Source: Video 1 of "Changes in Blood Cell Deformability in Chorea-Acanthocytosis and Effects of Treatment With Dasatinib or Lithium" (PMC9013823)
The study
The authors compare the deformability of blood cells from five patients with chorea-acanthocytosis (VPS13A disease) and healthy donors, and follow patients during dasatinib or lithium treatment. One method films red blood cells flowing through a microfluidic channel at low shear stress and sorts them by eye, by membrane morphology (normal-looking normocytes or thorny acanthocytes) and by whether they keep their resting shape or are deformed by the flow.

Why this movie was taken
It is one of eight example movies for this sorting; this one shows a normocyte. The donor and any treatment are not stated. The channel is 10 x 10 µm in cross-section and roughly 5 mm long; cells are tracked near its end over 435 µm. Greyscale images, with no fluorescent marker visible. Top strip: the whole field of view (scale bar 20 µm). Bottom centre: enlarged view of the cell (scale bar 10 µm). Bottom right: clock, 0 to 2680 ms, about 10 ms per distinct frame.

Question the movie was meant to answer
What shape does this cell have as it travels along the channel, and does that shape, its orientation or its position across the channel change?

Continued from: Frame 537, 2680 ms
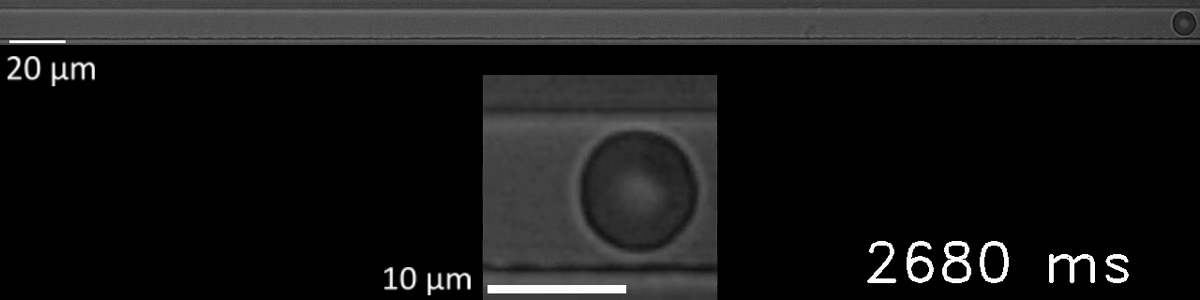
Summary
This red blood cell behaves as a near-rigid tumbling disc. Its membrane and spectrin skeleton probably resist the weak fluid stress, so the flow turns the cell without lasting change of shape. It enters as a smooth, face-on discocyte about 8.6 µm wide (0 ms) and begins shortening along the flow after about 200 ms. It passes edge-on, about 4 µm along the flow, near 430 ms, then again near 1300 and 2155 ms. Each quick turn is followed by a slow, nearly face-on phase. The rhythm of about 0.85 s per half-turn predicted the third passage to within about 10 ms. Shortening near 390 ms might suggest parachute-like bending, but the side profile and reopening dimple fit tilt better. The cell leaves at 2680 ms as the same smooth, dimpled disc, having travelled at about 160 µm/s, slowing to about 140 µm/s near edge-on. Healthy red cells are known to tumble like rigid bodies at low shear stress (PMC8767062).

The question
The cell is a thornless discocyte that recovers its resting shape, changes orientation repeatedly and drifts only slightly, by about 0.3 µm from nearer the lower wall to the midline, mostly after 1800 ms. The movie answers this largely. Frames at 0, 840, 1640, 2440 and 2680 ms clearly show the recovered disc; 390–500, 1250–1370 and 2100–2210 ms show the three turns. Continued rotation in one direction is inferred but well supported: the pale side switches from rear to front at every edge-on view and drifts back through each face-on phase, and the third approach resembles the first more than the second, as expected after a full tumble. Mild reversible deformation cannot be excluded, because the cell measures about 9.4 µm across the channel when edge-on, some 8% more than when face-on. Position in depth is not visible. An undeformed cell at such low stress is not necessarily stiff.

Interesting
First, the cell tumbles regularly although it lies within about 0.35 µm of the midline between the side walls. It may be displaced in depth, where shear is uneven. The rhythm is well supported; the cause is a guess. Orthogonal-view or holographic imaging, with flow speed varied, could test it.

Second, the lower end leads on each approach to edge-on, and the slant then swings toward the upper end, strongly in the first turn, less in the second, and from a large lower lead to almost upright in the third. Uneven wall drag, a drifting rotation axis or slight membrane asymmetry could contribute; drag in the narrower lower gap alone is unlikely, because the gaps were nearly equal by the third turn. I am fairly sure of the pattern, but not its cause. Rotating the same cell in optical tweezers, then comparing many cells, could separate these.

Third, single views can mislead. The notched profile at 450 ms resembles deformation but resolves within about 10 ms, so single-frame sorting could confuse tumbling with bending. Conversely, the 8% widening near edge-on repeats in all three turns and a rigid disc should not show it; it is either slight elastic stretching or an optical effect of the upright rim. Blinded scoring of single frames against full tracks, and imaging fixed, rigid cells tumbling in the same channel, would measure these errors.

